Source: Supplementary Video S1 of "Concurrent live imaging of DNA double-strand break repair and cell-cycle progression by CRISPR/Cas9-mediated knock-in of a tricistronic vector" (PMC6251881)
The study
The authors use CRISPR/Cas9 to insert one tricistronic "Focicle" cassette at the ROSA26 locus of mouse NIH3T3 fibroblasts. It encodes three fluorescent fusion proteins: the foci-forming region of mouse 53BP1, which gathers at double-strand break sites, and the two FUCCI cell-cycle indicators, hCdt1 and hGmnn.

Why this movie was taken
It is cited in the validation of the probes as cell-cycle indicators; no irradiation or drug is mentioned for it. The construct number is not stated. If it is Focicle2, used in most of the paper's experiments, green is Ypet/m53BP1FFR, red is mRuby3/hCdt1 and blue is mTagBFP2/hGmnn (in Focicle3 red and blue are swapped). Single merged panel, confocal microscope, 37 °C, 5% CO2; the time-lapse work used a 20× lens without z-stacks. The methods give one image every 10 min for up to 150 frames (25 h); the file may contain repeated frames. No clock or scale bar is visible in the frames supplied.

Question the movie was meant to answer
How does the nuclear signal of the cell-cycle indicators behave over time in individual living cells?

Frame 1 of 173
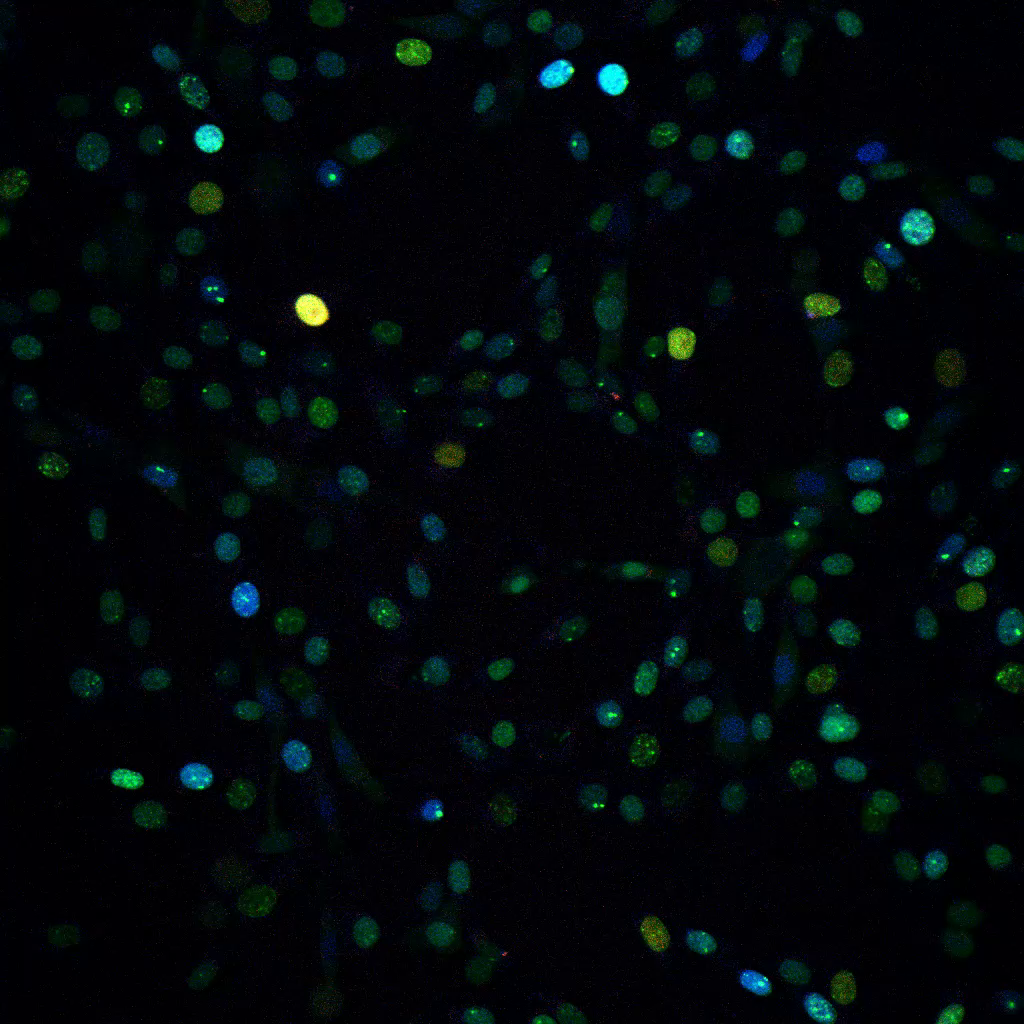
These mouse fibroblasts carry a three-part reporter in which cell-cycle proteolysis decides which indicator a nucleus keeps. In other FUCCI cells, SCF-Skp2 removes the Cdt1 fragment as S phase starts, so it accumulates in G1. APC/C-Cdh1 removes the Geminin fragment from late mitosis through G1, so it builds up in S and G2 (PMC10958192) and disperses when the nuclear envelope breaks down. The 53BP1 fragment is known to bind modified nucleosomes around double-strand breaks. The movie asks whether single nuclei exchange the two indicators in that order.

The population looks asynchronous: neighbouring nuclei differ widely in indicator balance. Nuclear size suggests which indicator is which. One is strong in about 14 of some 210 nuclei, whose median area is about 1.6 times that of the roughly 45 nuclei rich in the other. The larger nuclei are probably in S or G2 and Geminin-rich, the smaller ones in G1 and Cdt1-rich, which would fit Focicle3 rather than Focicle2. Most others show 53BP1 with only weak indicator signal, so their phase cannot be assigned from one frame, particularly as expression may differ between cells. I see no clear mitotic figure yet.

The 53BP1 probe is diffuse in most nuclei, but many hold one or two large foci and some hold numerous small ones. With no damaging treatment mentioned, these probably mark spontaneous lesions, perhaps from replication stress, though a probe focus alone does not prove a break.

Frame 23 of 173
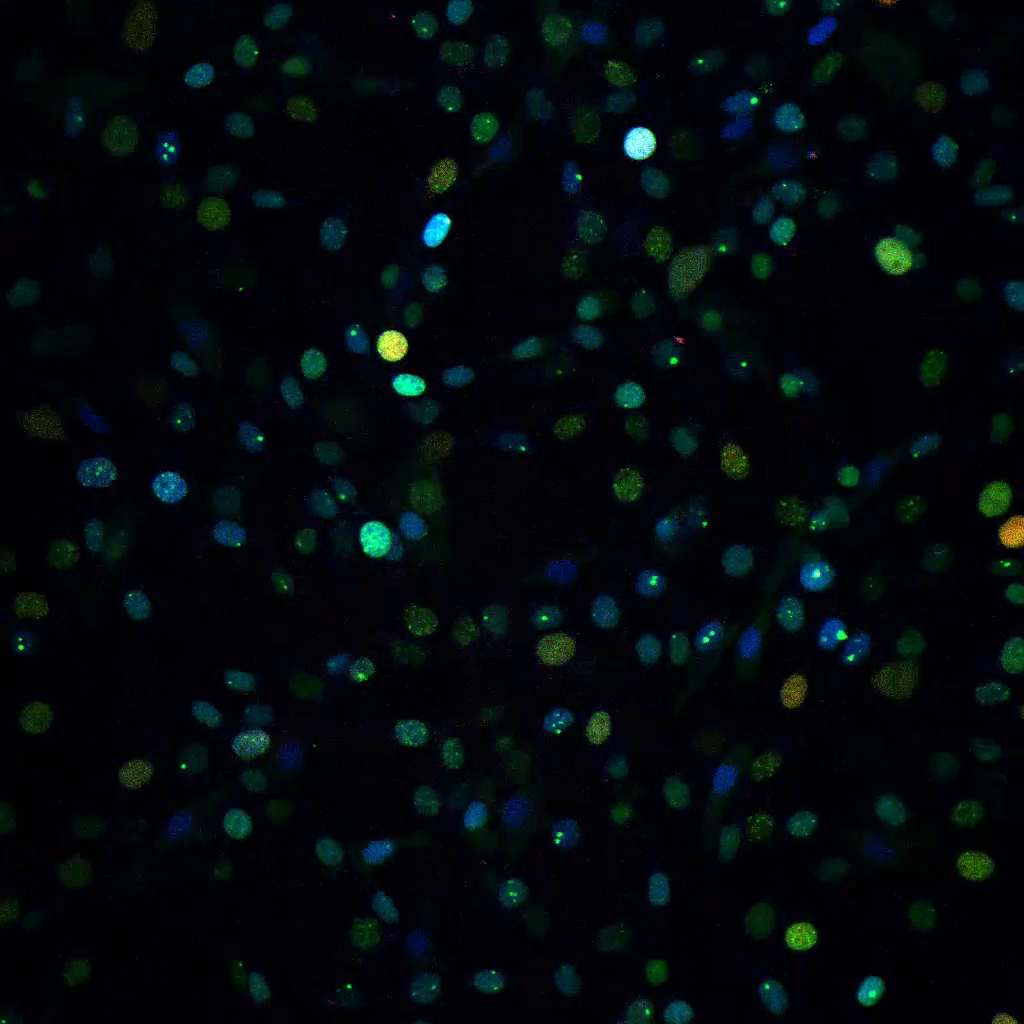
Individual nuclei now show the cycle running, and its order supports the Focicle3 reading. The brightest, Geminin-rich nucleus spreads and rounds up, then is replaced within a few frames by two small neighbouring nuclei lacking that signal, presumably because APC/C destroyed Geminin at mitotic exit. The pair, almost certainly its daughters, brighten with 53BP1 probe, partly as they come into focus, then slowly gain the other indicator, as expected for Cdt1 accumulating in G1.

The opposite exchange happens without division: a Cdt1-rich nucleus gradually gains Geminin and loses more than half its Cdt1 signal over about 3 h, consistent with entry into S phase, and another follows less far. A few large, dim, diffuse Geminin-positive cells are probably mitotic, their nuclear envelopes open.

Many single large foci now fall in Cdt1-positive nuclei, resembling the 53BP1 bodies that in other cells mark replication damage inherited into G1 (PMC5751214).

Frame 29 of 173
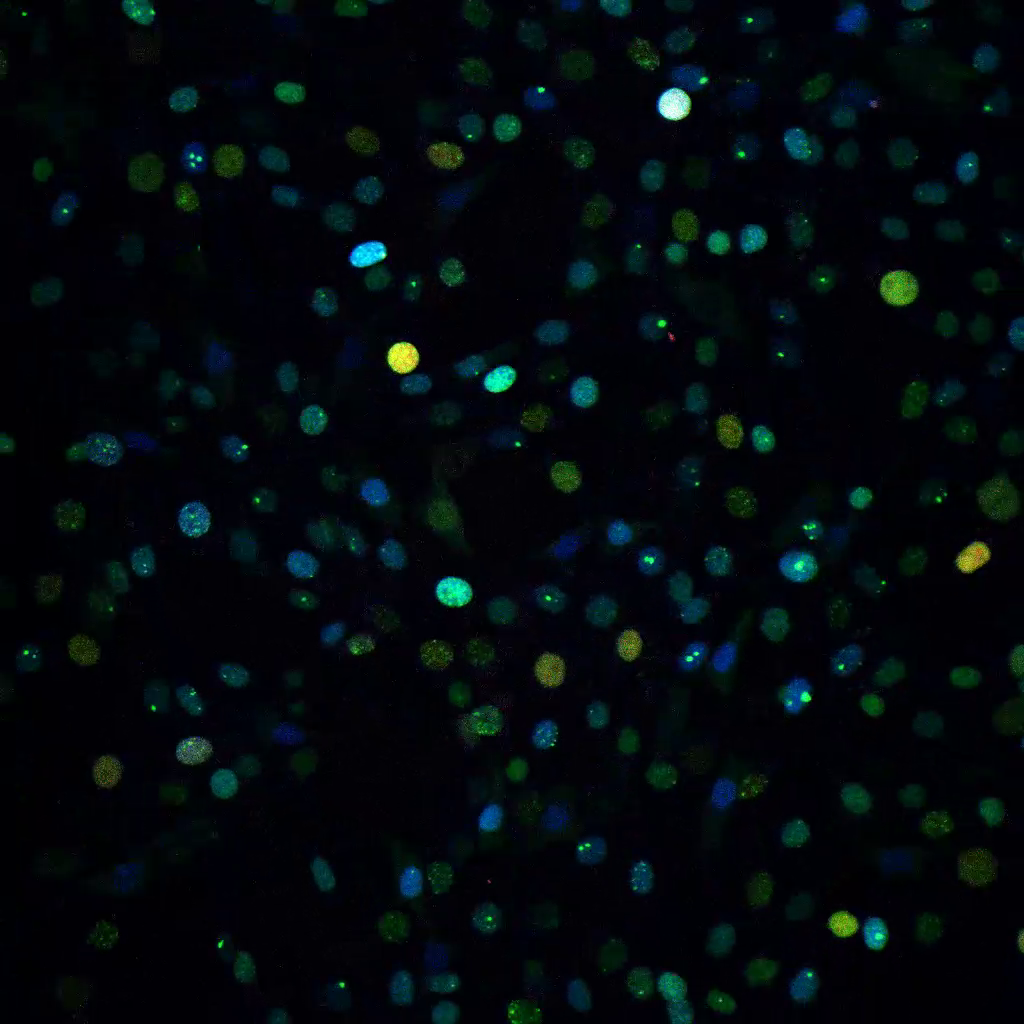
Mitotic exit is returning probes to new nuclei while Geminin is lost. Two of the large, diffuse, Geminin-positive cells I called probably mitotic are each replaced, between one frame and the next, by a close pair of small nuclei that show concentrated 53BP1 probe and little Geminin. This strengthens the mitotic reading and the Focicle3 assignment. The surviving probe is presumably re-imported as the nuclear envelope reforms, while APC/C destroys Geminin. One pair then separates, and may already be gaining a little Cdt1.

Other cells are probably entering mitosis: two well-defined Geminin-positive nuclei stay in place but become larger, dimmer and more diffuse. Envelope breakdown would spread their soluble probes through the whole cell, so this dimming alone need not mean degradation.

Most other nuclei keep their indicator balance, as expected over roughly an hour at the nominal interval. Large 53BP1 foci in several Cdt1-positive nuclei persist too, suggesting stable compartments rather than rapidly resolved lesions.

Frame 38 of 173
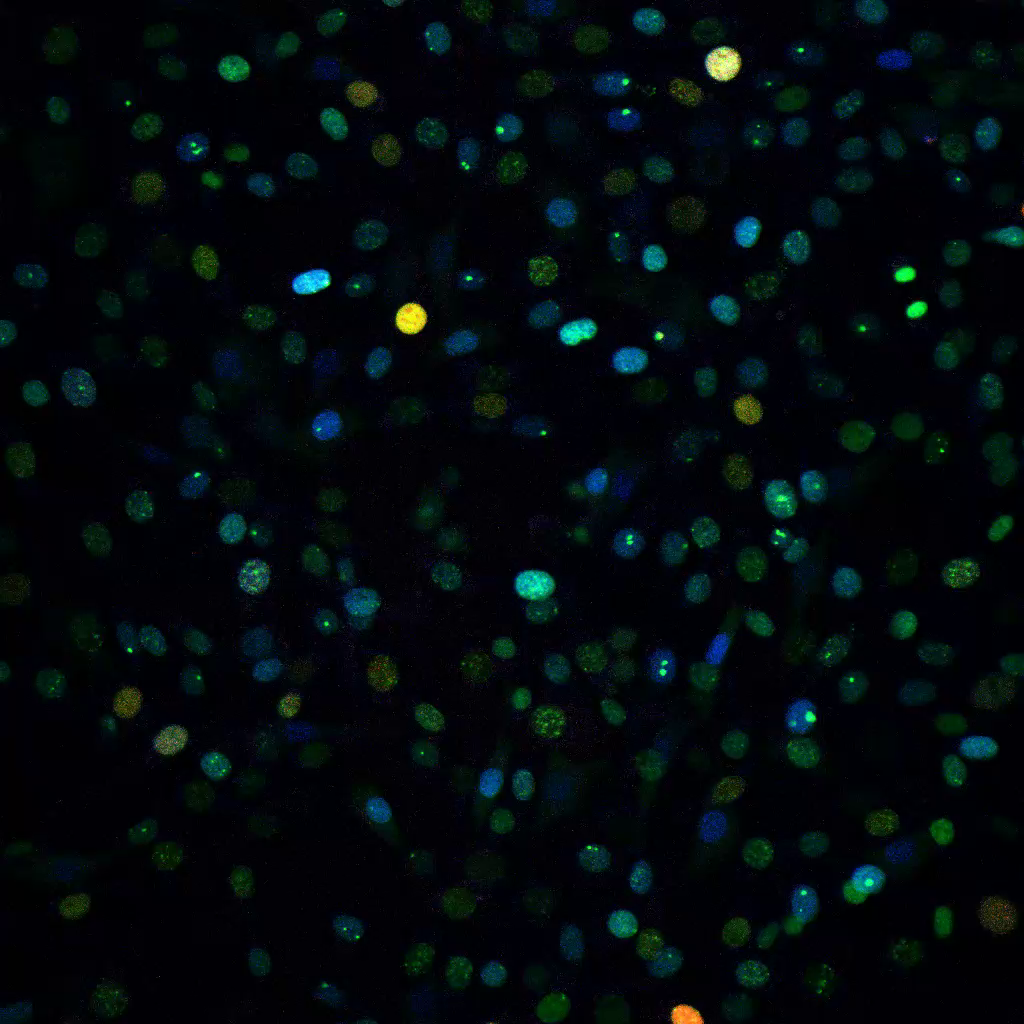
The cycle's two switches now play out in single cells: mitotic exit abruptly, S-phase entry gradually. A bright Geminin-positive nucleus swells and dims, presumably as its envelope opens, then within a couple of frames becomes two compact parallel bars that move apart. Both daughters are brilliant with 53BP1 probe but lack detectable Geminin, fitting rapid APC/C destruction while the surviving probe concentrates in small reforming nuclei. The probe is still diffuse in them, without obvious foci. Several other Geminin-positive nuclei also become large and faint, and one probably leaves a dim pair.

Elsewhere, the bright nucleus carrying both indicators steadily loses Cdt1 but keeps Geminin, without dividing; a dimmer one follows. This overlap probably marks the G1/S transition, with SCF-Skp2 clearing Cdt1 after APC/C-Cdh1 has released Geminin. A speckled Cdt1-rich nucleus appears to be starting the same exchange as Geminin rises.

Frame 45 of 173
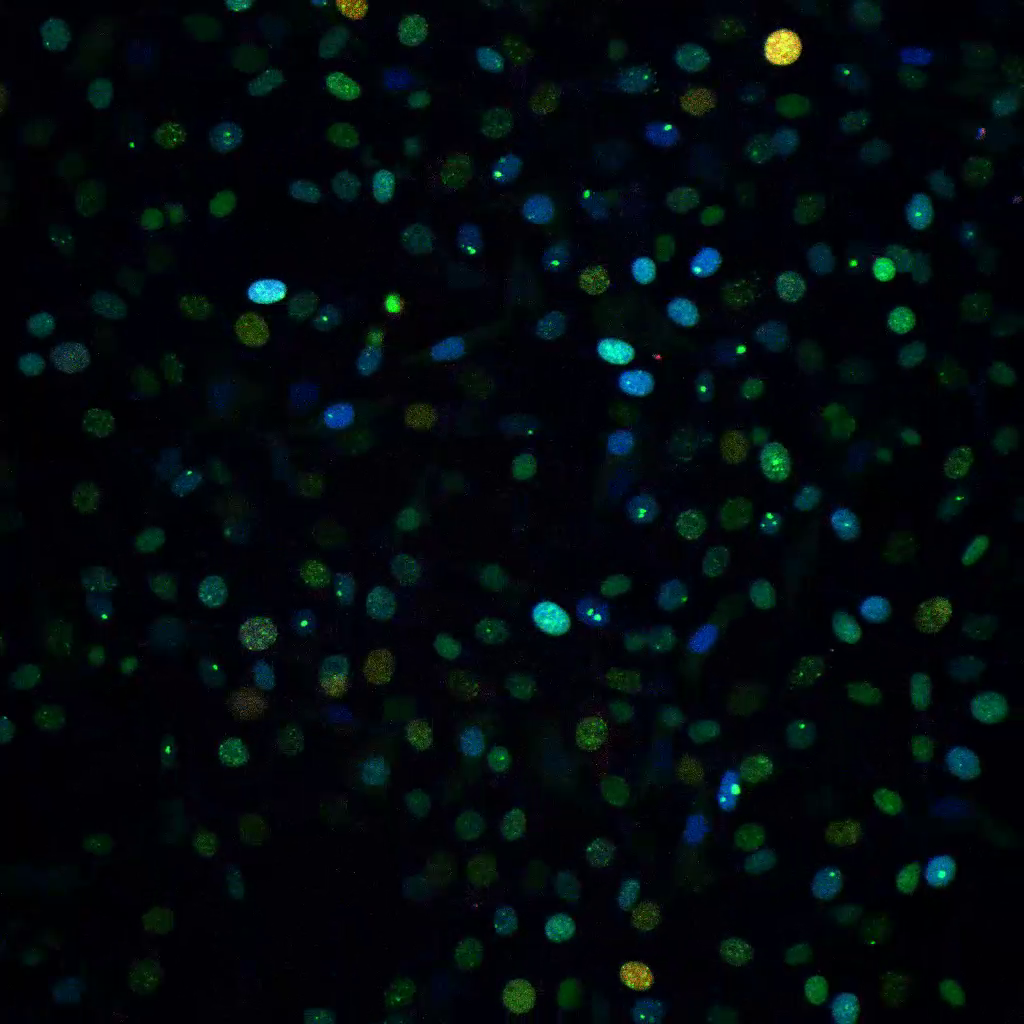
One brightly Geminin-positive cell passes through mitosis from start to end, separating envelope breakdown from Geminin destruction. It is the nucleus that was already trading Cdt1 for Geminin when the movie began, so one followed cell now joins S-phase entry to division: about 6 h after Geminin is first detectable, its daughters appear. Its compact nucleus abruptly gives way to signal filling an angular cell outline, so the envelope has probably opened. The cell then rounds up, still clearly Geminin-positive, for about 30-40 min at the nominal interval, presumably while chromosomes align and the spindle checkpoint restrains APC/C. In one further image, most Geminin disappears and a small, 53BP1-bright nucleus appears with a dimmer sister, out of focus beside a Cdt1-rich neighbour. This supports the earlier inference that the first dimming is dispersal, not degradation. Another Geminin-positive nucleus also spreads into a cell-shaped haze, but I cannot trace its daughters.

The earlier daughter pair rounds, enlarges and dims without regaining Geminin, probably as chromatin decondenses and the nuclei expand. The bright dual-positive nucleus has lost roughly three quarters of its original Cdt1 signal while keeping Geminin, well into its probable S phase without division.

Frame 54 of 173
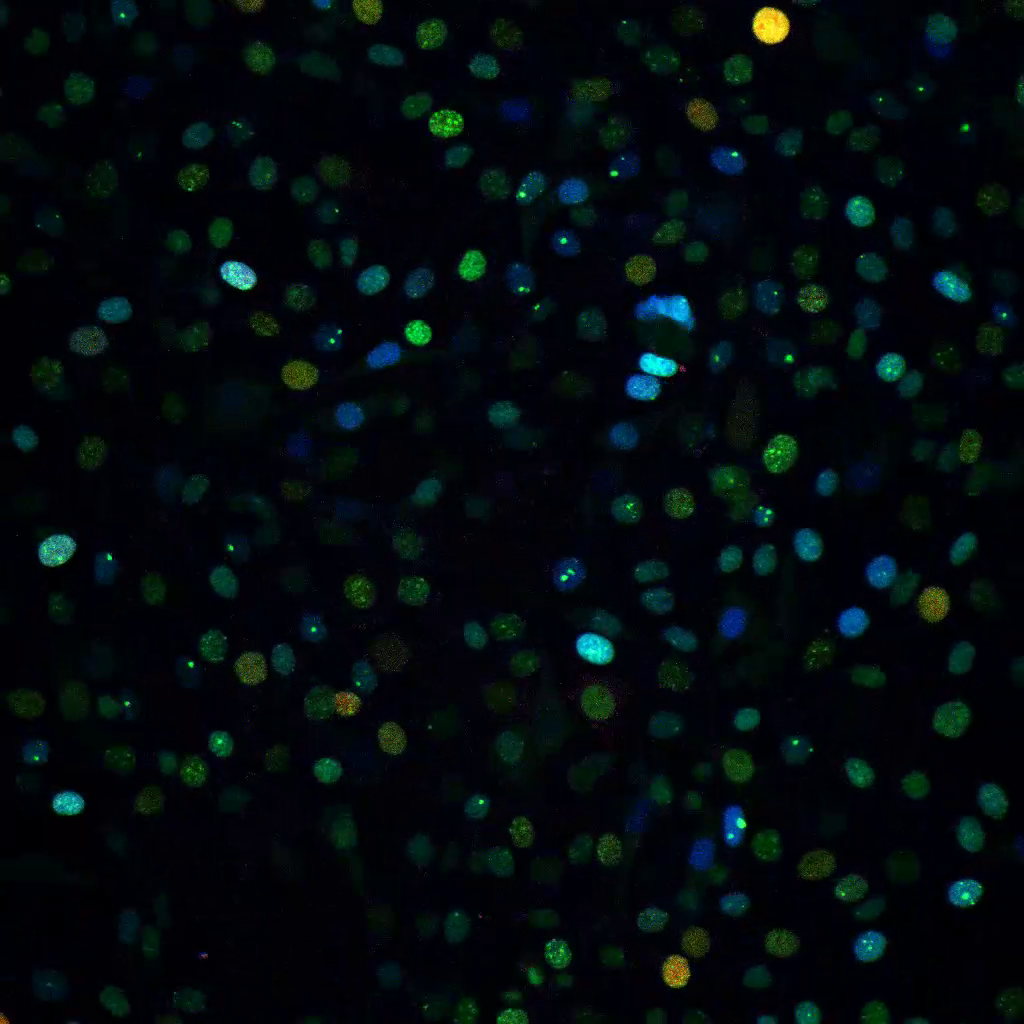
The newest G1 cells are now rebuilding their Cdt1 pool, the slow half of the reset that mitotic exit began. An already separated daughter pair moves farther apart while its 53BP1-dominated nuclei both gain Cdt1 and remain without visible Geminin. SCF-Skp2 is presumably low, so newly made Cdt1 can accumulate; the matched rise fits sisters sharing that state. The more recently divided pair lags. The dimmer sister first lies out of focus against a Cdt1-rich neighbour, then comes clear of it and brightens, so both sisters now stand apart as similar 53BP1-bright nuclei with only faint Cdt1 about 80 min after division.

At the opposite boundary, a strongly Cdt1-positive nucleus pales as Geminin appears, probably starting S phase. One Geminin-positive nucleus abruptly becomes a faint, elongated haze, probably envelope breakdown.

Several Cdt1-rich nuclei converge into one irregular, overlapping patch bordering a dim rounded area. This is probably crowding or compression, possibly by a rounding cell, rather than division or nuclear fusion.

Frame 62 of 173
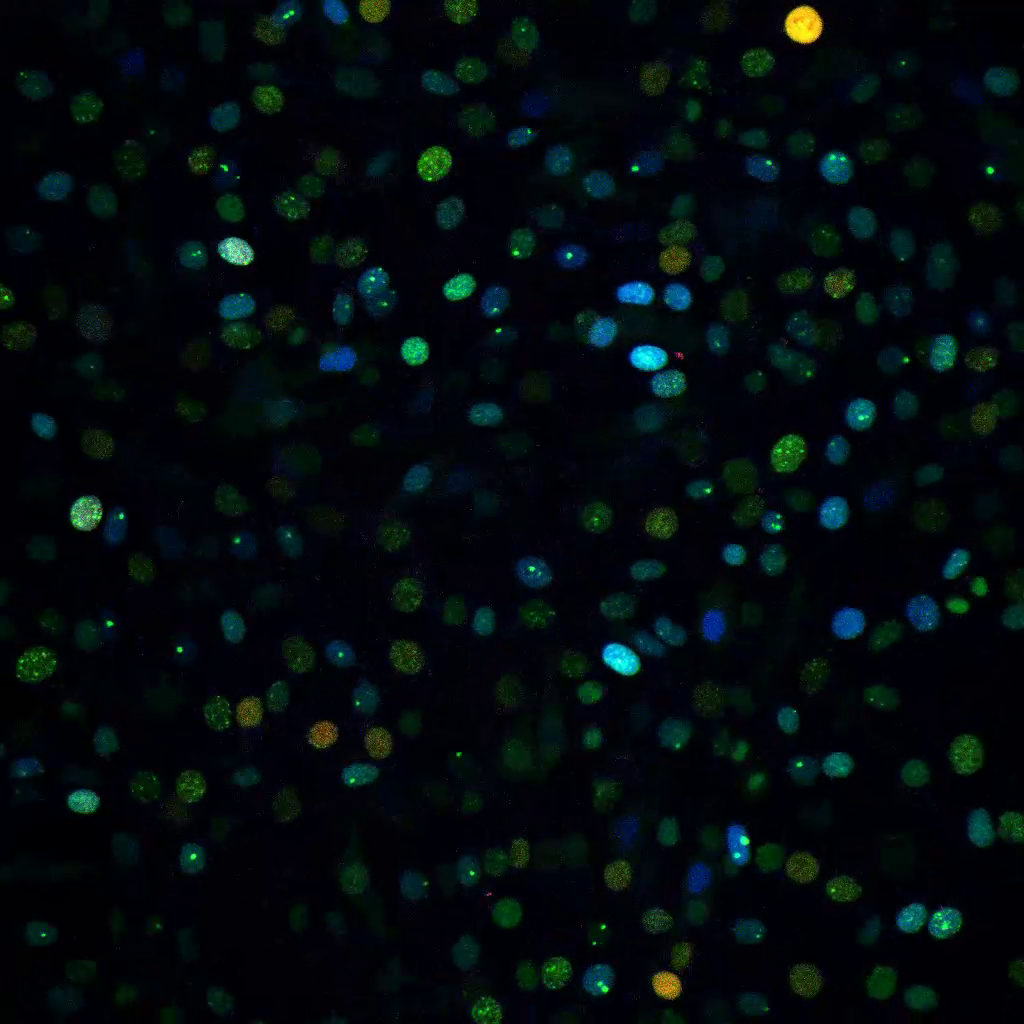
Two more Geminin-positive cells complete the mitotic reset. One keeps a compact, bright nucleus, then abruptly spreads its probes into a large, dim body, presumably as the envelope opens. It stays Geminin-positive for roughly 20-30 min at the nominal interval before two small 53BP1-bright nuclei without visible Geminin replace it. Another follows a similar course, probably leaving a small, fainter pair. The timing again fits APC/C destroying Geminin at mitotic exit, after dispersal.

The latest daughters in the previous note, then lacking clear Cdt1, now both show a slight gain, so their Cdt1 rebuilding lags division. At the G1/S side, two strong dual-positive nuclei shift from Cdt1 toward Geminin without dividing, while two speckled, 53BP1-rich nuclei gain Geminin, probably as they progress through S phase.

The crowded Cdt1-rich patch separates into three smooth nuclei that keep their Cdt1, supporting transient compression rather than fusion or division.

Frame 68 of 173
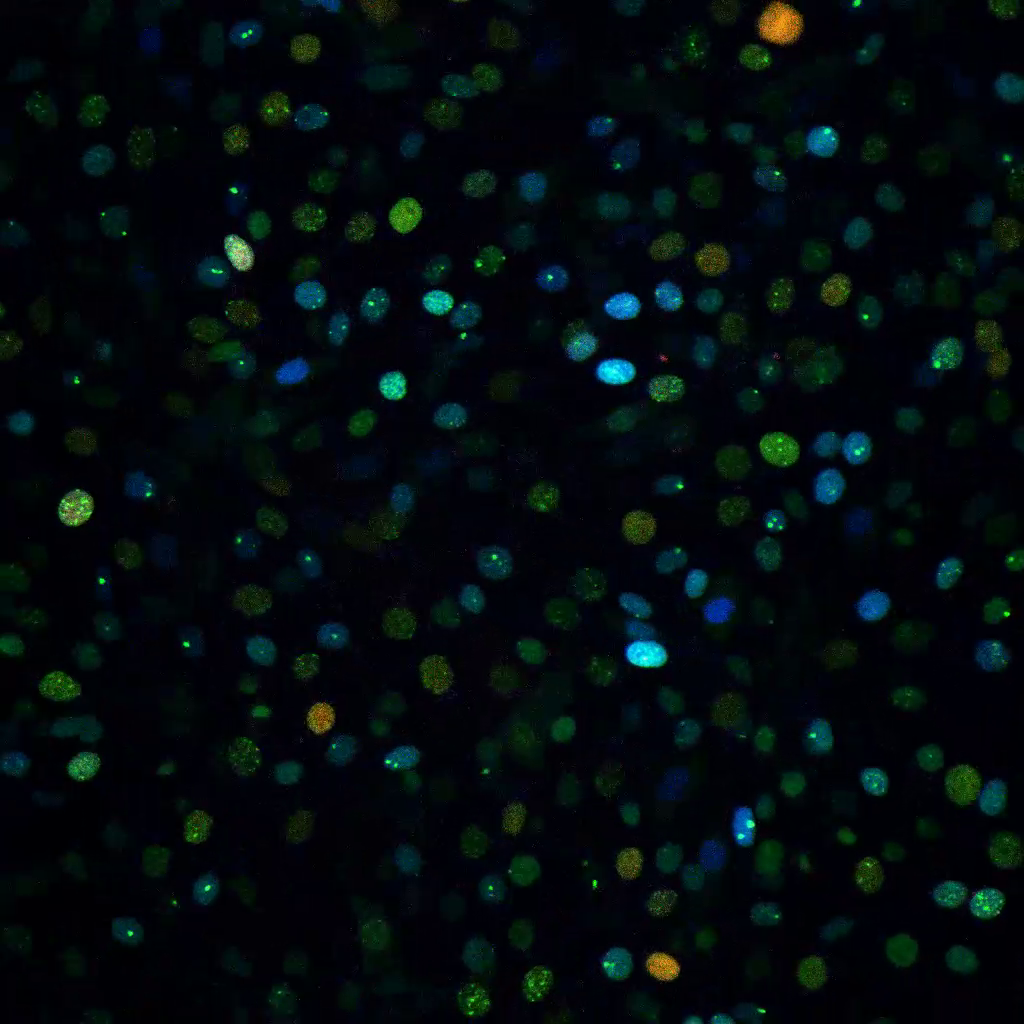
The brightest Geminin-positive cell is probably entering mitosis and has not yet reached the Geminin-destruction step. It is the bright nucleus followed earlier as it exchanged Cdt1 for Geminin. A faint halo of Geminin first surrounds its still compact nucleus, perhaps as the envelope starts to leak. One image later the probes fill a larger, angular body that then rounds. Geminin is still strong some 20 min after the halo, presumably because the spindle checkpoint restrains APC/C. The 53BP1 signal appears to fall more than Geminin, but display saturation could hide how far Geminin was diluted. A fainter Geminin-positive nucleus disperses early and probably leaves two small, 53BP1-dominated daughters.

In G1, the recent sister pair, 53BP1-bright and without visible Geminin, gains Cdt1 nearly in step, one only slightly ahead of the other. At the opposite boundary, a speckled nucleus loses much of its Cdt1 within about an hour without dividing, and the two strong dual-positive nuclei noted earlier keep shifting toward Geminin. This fits continuing SCF-Skp2 activity during S-phase entry. Large 53BP1 foci persist in many Cdt1-positive nuclei.

